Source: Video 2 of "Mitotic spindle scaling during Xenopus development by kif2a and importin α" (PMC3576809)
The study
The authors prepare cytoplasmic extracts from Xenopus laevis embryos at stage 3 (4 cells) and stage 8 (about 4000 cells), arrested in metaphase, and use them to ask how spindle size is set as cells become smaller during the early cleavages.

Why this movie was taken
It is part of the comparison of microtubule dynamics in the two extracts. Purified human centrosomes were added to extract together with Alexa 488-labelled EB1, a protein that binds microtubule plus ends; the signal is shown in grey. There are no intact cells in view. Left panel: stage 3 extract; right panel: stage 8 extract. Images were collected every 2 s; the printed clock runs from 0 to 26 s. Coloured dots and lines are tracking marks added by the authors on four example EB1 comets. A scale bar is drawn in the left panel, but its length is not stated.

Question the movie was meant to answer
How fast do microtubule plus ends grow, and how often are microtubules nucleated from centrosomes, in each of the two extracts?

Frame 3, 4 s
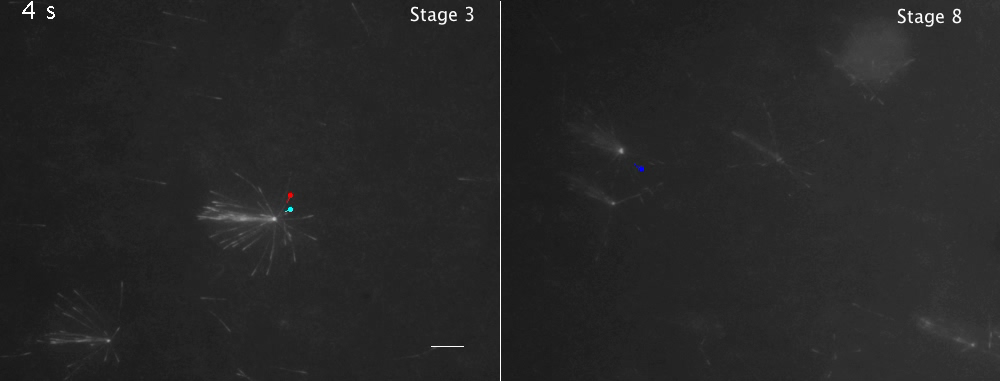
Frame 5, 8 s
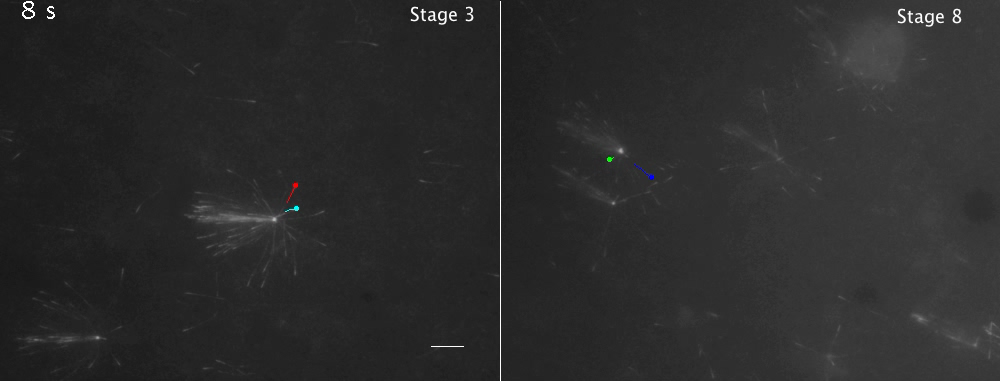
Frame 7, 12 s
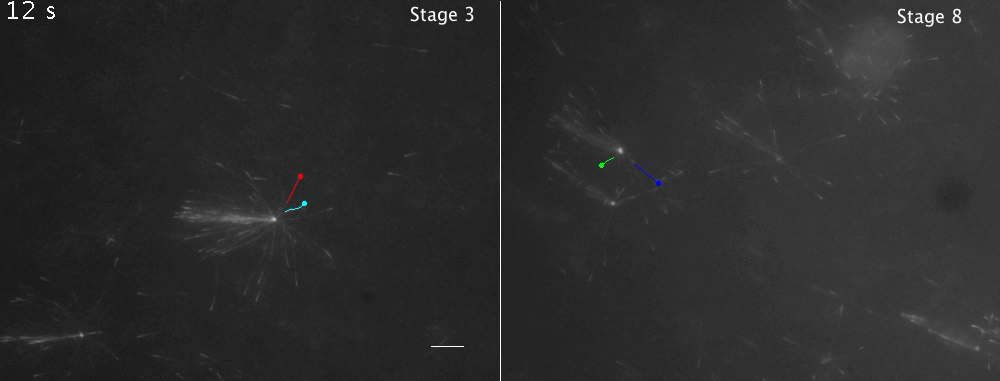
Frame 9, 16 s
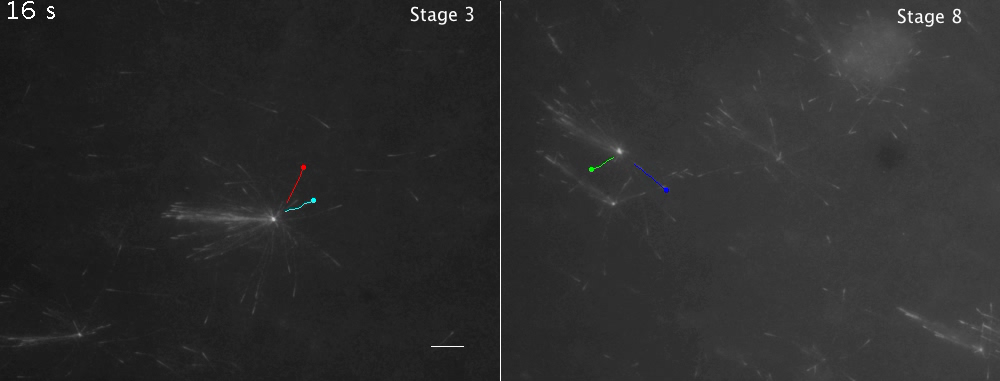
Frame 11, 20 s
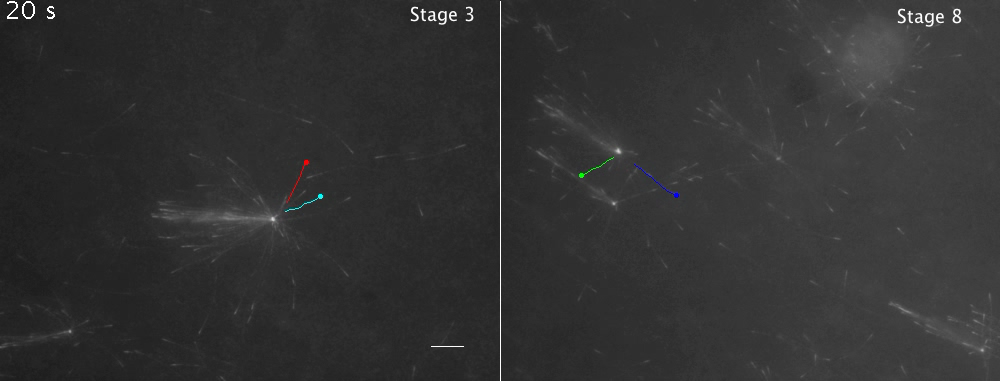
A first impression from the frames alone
A drifting dark body acts as an accidental flow tracer, and its path matches the common axis of the stage 8 asters. Seen: a diffuse dark spot first shows at about 6-8 s and crosses much of the field by 22 s. It averages roughly half a scale bar per second, unevenly, being slowest near 10-12 s. Its path is nearly parallel to the dense rays of the stage 8 asters and heads the same way as those rays point. The nearby centrosomes barely move. Inference: fluid or debris at another depth is still flowing along the aster axis while the asters are held, probably at the glass. This gives direct support for flow as the cause of the lopsidedness, which my notes only assumed for this extract. It also weakens the motor-only account of transport in stage 3, since flow in these preparations can persist and can outpace the fast free microtubules. The body could be a droplet or granule; its identity is unknown.

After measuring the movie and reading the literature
Drifting dark bodies reveal leftover flow in extract
In one stage 8 extract recording, two out-of-focus dark bodies drift along the long side of the lopsided microtubule asters, so some fluid was still moving, but microtubules in the plane of focus show no drift, so the flow is not shown to cause the lopsidedness.

Stated first: the test the causal claim needs inside this movie, drift of microtubules in the aster plane, came out negative, and the decisive tests (beads at several depths, sealed chambers, filming during loading) cannot be run here.

The observation is right. In the one stage 8 field a blurred dark body enters at the right and leaves through the top, detected in 9 of 9 frames from 4 to 12. It covers about 0.6 scale bar per second on heading 139 degrees and pauses at 10-12 s, with no repeated frame. The first reader missed a fainter second body, seen in 4 frames, about four times faster and heading 146 degrees. Two bodies at different speeds on nearly one heading, past asters that stay put, are best read as fluid moving at other depths. The same detector finds no travelling body in stage 3.

The densest rays of 4 of 4 stage 8 asters peak at 135-155 degrees early and mid-movie (3 of 4 late), along the drift and with its polarity. This is one coincidence in one field. Video 1 stage 8 agrees only weakly.

In the focal plane nothing drifts. Across 91 comet tracks, advection along the drift is -0.05 px per 2 s (95% -0.33 to 0.19); injected drifts show that 2 px would have been seen, while the slow body moves about 39. Away from asters 17 of 17 comets are slow, 12 heading against the drift and 5 with it, although 8 of 8 injected drifting points were found. Tips growing across the drift do not turn (26 tracks), and one of four centrosomes moves against it. One early octant comparison leaned toward drift but did not hold up. So the asters were in still fluid or attached. Alignment by earlier flow remains possible and untested.

The further claim, that drift weakens a motor account of stage 3, is not supported: 2 free comets move fast to the right and 1 fast to the left in the same region at overlapping times. One flow cannot do that; sliding on glass, a known nuisance in frog extract, can, though no motor was tested.

The passages read of the source paper mention neither flow nor lopsided asters; the opened figures show no EB1 aster. The nearest opened paper, PMC7759381, suspects bulk flow through asters but not flow-set polarity. Verdict: real residual flow, a preparation artefact and a caution, with cause unproven and low general interest.

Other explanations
1) Dirt on optics or stage motion. Against: asters stay put while two bodies move at different speeds; the stage 3 spot shows what a static defect looks like. About 2%.
2) Display or focus artefact. Stage 8 background rises from 40 to 59 grey levels and comets sharpen. This cannot move a spot 330 px, but it shows a field that is changing, perhaps settling. About 1% as full explanation.
3) Motor transport of the bodies. Against: about 7 and 25 times plus-end growth (2.7 px/s), roughly 2 and 8 um/s if growth is the paper's 18.9 um/min; out of focus; shared heading. The uneven steps and the pause are compatible with it for the slow body. About 4%.
4) Shared axis and flow direction agree by chance, or both follow chamber geometry. Not excluded, about 25%.
5) Asters lopsided through glass-bound motors or microtubules. In stage 3, 2 singly re-tracked free comets go right (12-26 px per 2 s until one turns) and 1 goes left (17-26 px), at overlapping times in one region, while another moves left at 5-9 px. One uniform flow cannot do that; sliding on glass can, but no motor was tested. This counts against the reader's claim that the drift weakens the motor account of stage 3. In stage 8, 0 of 17 free comets glide fast, so gliding is not supported there as cause; plain surface attachment remains. About 30% for stage 8.

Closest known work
Nearest opened: PMC7759381 (passages), interphase egg extract. It suspects that bulk flow of sol passes through the aster gel, and recalls that dynein adsorbed to unpassivated coverslips slides microtubules outward without moving the MTOC. Same: flow past asters and surface sliding in frog extract. Differs: interphase, actin-intact, actively driven; no aster polarity set by drift.
PMC6519983 (passages): vanadate added to avoid microtubules sliding on coverslips. Same: the gliding nuisance. Differs: no flow-biased asters.
PMC4379470 (abstract only): flow patterns bundles of microtubules without motors. Differs: no centrosomes.
Left as new: only that in one embryo-extract field drift direction and aster polarity coincide. Searches for flow-aligned centrosomal asters found no direct report.

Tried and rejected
Background cross-correlation: dominated by growing comets and static features; not used. Displacement-pair histogram: streaks lie along the rays in both senses. Wide-band kymographs missed even the visible body, so their emptiness means nothing. Video 1 tracking: mostly edge noise. Fast automatic comet tracks inside dense asters (8 of 83 in stage 8) run in both senses and are probably mislinks; the free-zone test with shuffled-frame and injection controls replaced them. The stage 3 advection and turning fits (20 and 7 tracks) are too small to use. The advection fit under-recovers small injected drifts (0.65 for 1 px, 1.3 for 2 px), and its cap of 14 px per step cannot see fast drifters, which is why the free-zone test was added.

